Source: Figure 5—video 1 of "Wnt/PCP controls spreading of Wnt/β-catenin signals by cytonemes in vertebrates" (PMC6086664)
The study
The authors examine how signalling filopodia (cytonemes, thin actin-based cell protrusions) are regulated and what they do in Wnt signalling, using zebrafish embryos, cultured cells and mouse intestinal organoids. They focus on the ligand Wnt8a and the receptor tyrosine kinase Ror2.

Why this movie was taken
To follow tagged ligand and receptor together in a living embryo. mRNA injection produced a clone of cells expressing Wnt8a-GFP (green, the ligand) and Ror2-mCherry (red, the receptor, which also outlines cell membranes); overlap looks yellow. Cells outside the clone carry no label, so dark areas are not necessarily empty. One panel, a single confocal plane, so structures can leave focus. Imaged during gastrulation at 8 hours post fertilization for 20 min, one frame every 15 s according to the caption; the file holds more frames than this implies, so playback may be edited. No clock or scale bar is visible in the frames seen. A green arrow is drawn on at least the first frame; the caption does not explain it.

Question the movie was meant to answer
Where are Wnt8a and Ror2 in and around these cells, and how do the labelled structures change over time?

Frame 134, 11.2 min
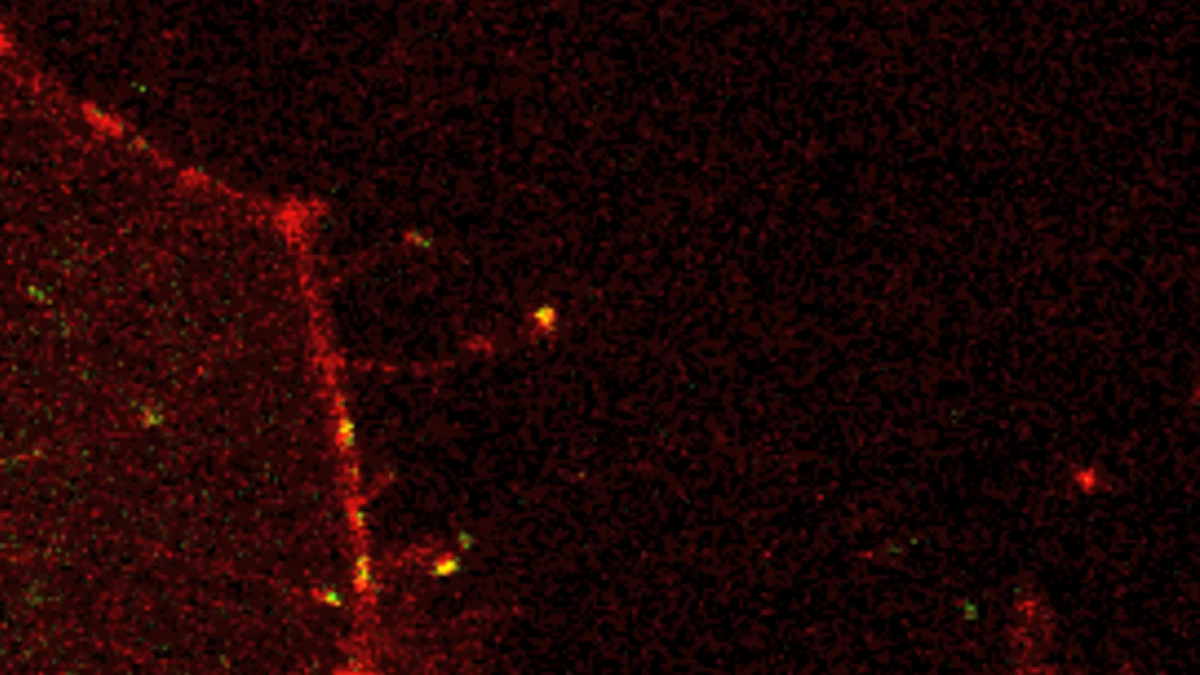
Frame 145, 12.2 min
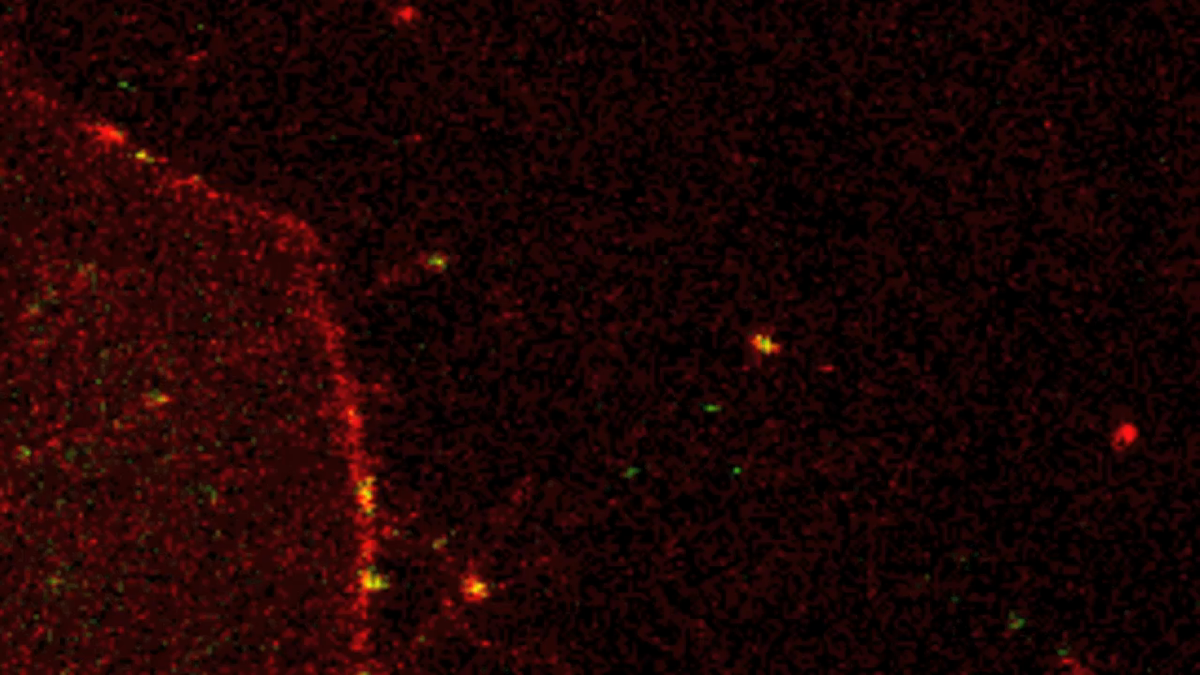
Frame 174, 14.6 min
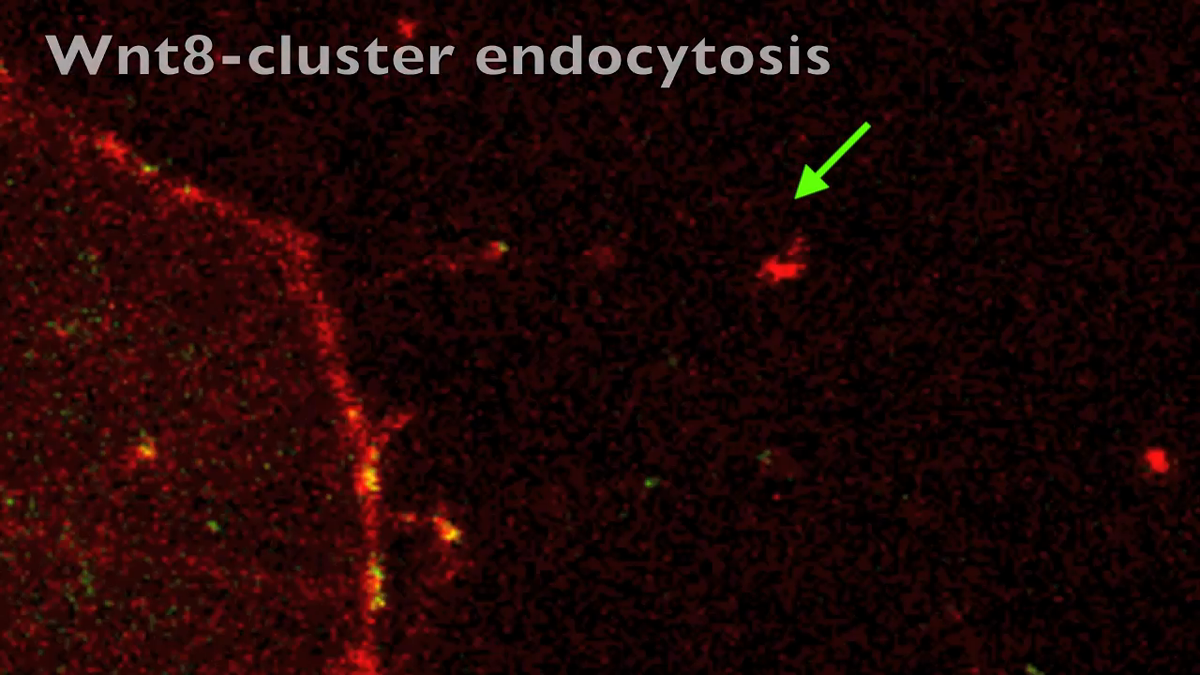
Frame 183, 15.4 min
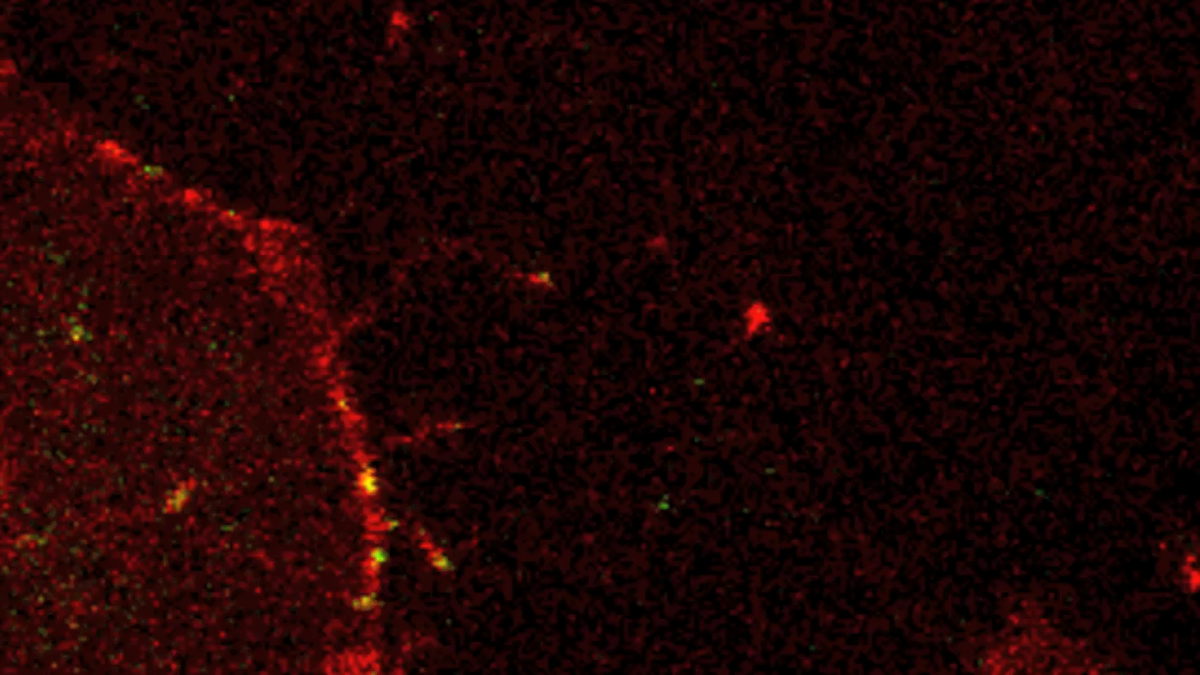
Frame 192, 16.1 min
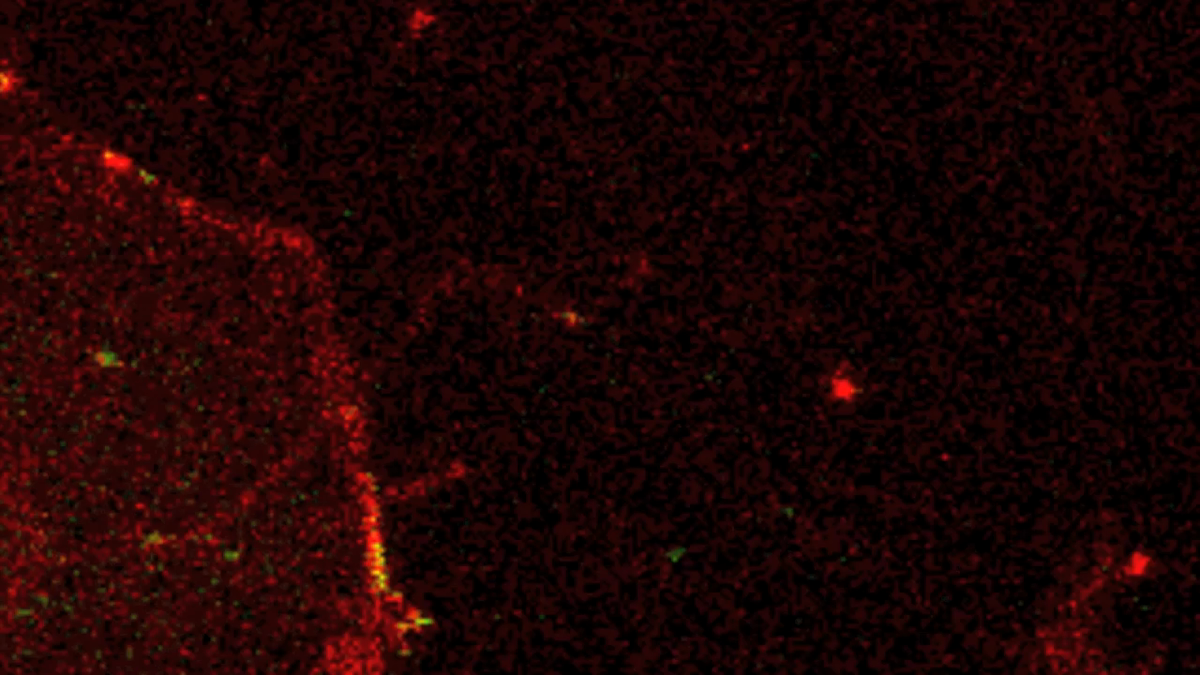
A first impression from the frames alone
The cytoneme shaft breaks and the tip leaves carrying receptor as well as ligand. Seen: the shaft is visible at frame 134, fragmented at 143, and at 145 the cluster has jumped outward far more than in earlier steps, with no continuous shaft afterwards. A smaller double-positive spot trailing the main cluster at 143 is no longer separate at 145. Inference: the tip was severed or pulled off under tension, and the receiver acquired Ror2 made by the sender. This would differ from ligand handover to a resident receptor and could give signalling ability to a cell lacking Ror2. My notes cite a report of Wnt5b-Ror2 handover in zebrafish (PMC10764289), so the idea has precedent; a visible break in a Wnt8a cytoneme is the part worth checking.

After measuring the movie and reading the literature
A signalling thread sheds its loaded tip
In one live zebrafish embryo, the end of one thin cell protrusion, carrying a Wnt signal and its receptor, appears to come away from the sending cell and move off; the paper already describes this as pruning of the tip followed by uptake into a neighbour.

First, what could not be tested: other focal planes, force on the shaft, a donor membrane marker, and signalling in the receiver. The cause of the separation and its effect on the neighbour are therefore open.

A cell in a gastrulating zebrafish extends thin protrusions bearing clusters of the ligand Wnt8a and the receptor Ror2. Three were followed; one loses its tip cluster. The movie has only 43 real images, so the event is seen in a handful of them.

The shaft is continuous up to frame 134, well above empty-field paths. At 141 it is beaded, though above background. At 145 the stretch nearest the cluster is about at background, with a wider dark gap. Steps of the cluster, typically 17 px before, become 68, 110 and 108 px, then keep a median of 51 px. This suggests loss of a tether. The cluster is double-positive until 169, and no second such object is near it at 145-173. So receptor and ligand leave together.

Several measurements pull the other way. Red and green sums dip at 145 before recovering; a trailing double-positive spot at 141 is not accounted for; signal in the last quarter of the path is above the null again at 181; and the whole path stays above null because a second cytoneme enters it. Green at the second tip also falls at about the time the cluster loses green, though less. A shaft out of plane, or a different object, thus keeps some weight.

Tension is not supported: the shaft was slack shortly before, and large steps recur long afterwards. Donor origin of the labelled Ror2 is a sound inference, since only the clone carries label.

The source paper has the event. The legends of Figure 5 and its supplement name 'pruning of the cytoneme tip after successful cytonemal delivery', with separate channels and a drawn receiver, and the text reports endocytosis of the cluster. Related work shows Wnt5b-Ror2 transfer with donor membrane, and signalling in receivers irrespective of their own Ror2, but notes that Wnt8a clones did not raise JNK above basal. Wnt8a release from a retracting filopodium was filmed earlier.

Neither of the two other movies shows a Wnt-positive tip detaching. One gives an ambiguous red-only blob that parts from a cytoneme and may touch it again. The finding is real but single, and already reported; only the measurements are added.

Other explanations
1. Shaft leaves the plane and stays attached for longer (about 12%). For: single plane, dim shaft, faint red spots between the second tip and the cluster at 176-206, last-quarter signal 2.5 at 181. Against: multidirectional steps after 145 and later green loss with red kept.
2. The outer cluster is another object entering the plane (about 8%). For: steps of 68-110 px, the dip at 145, the trailing spot unaccounted for; in fig4-video1 a red blob touches and leaves a cytoneme. Against: no second bright double-positive candidate at 145-173 and similar sums at 138-141 and 148-169.
3. Severing by tension, a sub-claim: not supported. The shaft was curved at 126-133, straighter by 140, and 100-143 px steps recur long after, so the jump does not measure recoil. Pinching, pruning or uptake by the receiver fit as well.
4. Drift or splice: rejected; clone edge and other cytonemes stay while the cluster moves.

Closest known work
Nearest: PMC6086664 (source, opened), same event in the same movie, called tip pruning and endocytosis of the Wnt8a-Ror2 cluster. What is left as new is only the measured shaft gap and step sizes, in one event.
PMC10764289 (opened): Wnt5b-Ror2 handed over by zebrafish cytonemes, membrane marker travelling too, 'suggesting a transfer of the cytoneme tip vesicle'; dynamin-dependent uptake; receivers signal irrespective of their own functional Ror2. Differs by ligand. It says Wnt8a clones did not activate JNK above basal, against the proposed consequence here.
PMC3888416 (opened): Wnt8a-Venus puncta released from a retracting zebrafish filopodium, 3 puncta in 2 of 9 embryos; no Ror2.
PMC11257967 (opened): review proposing pulling on contact as a force for filopodium tip scission.
PMC10523461 (abstract only): cytoneme-based ROR2 dissemination in gastric cancer.

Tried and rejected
File frames as time points: only 43 images. First shaft-path test: starts lay inside the clone and the script failed at 145; redone in a check. The 110 px jump as recoil: steps of 100-143 px recur later. Drift: rejected. My first statement that fig4-video1 shows no separation: it rested on frames 1-121 in close-up; the remainder has one ambiguous red-only case. Treating green loss as wholly specific to the cluster: narrowed, as the second tip also dims.

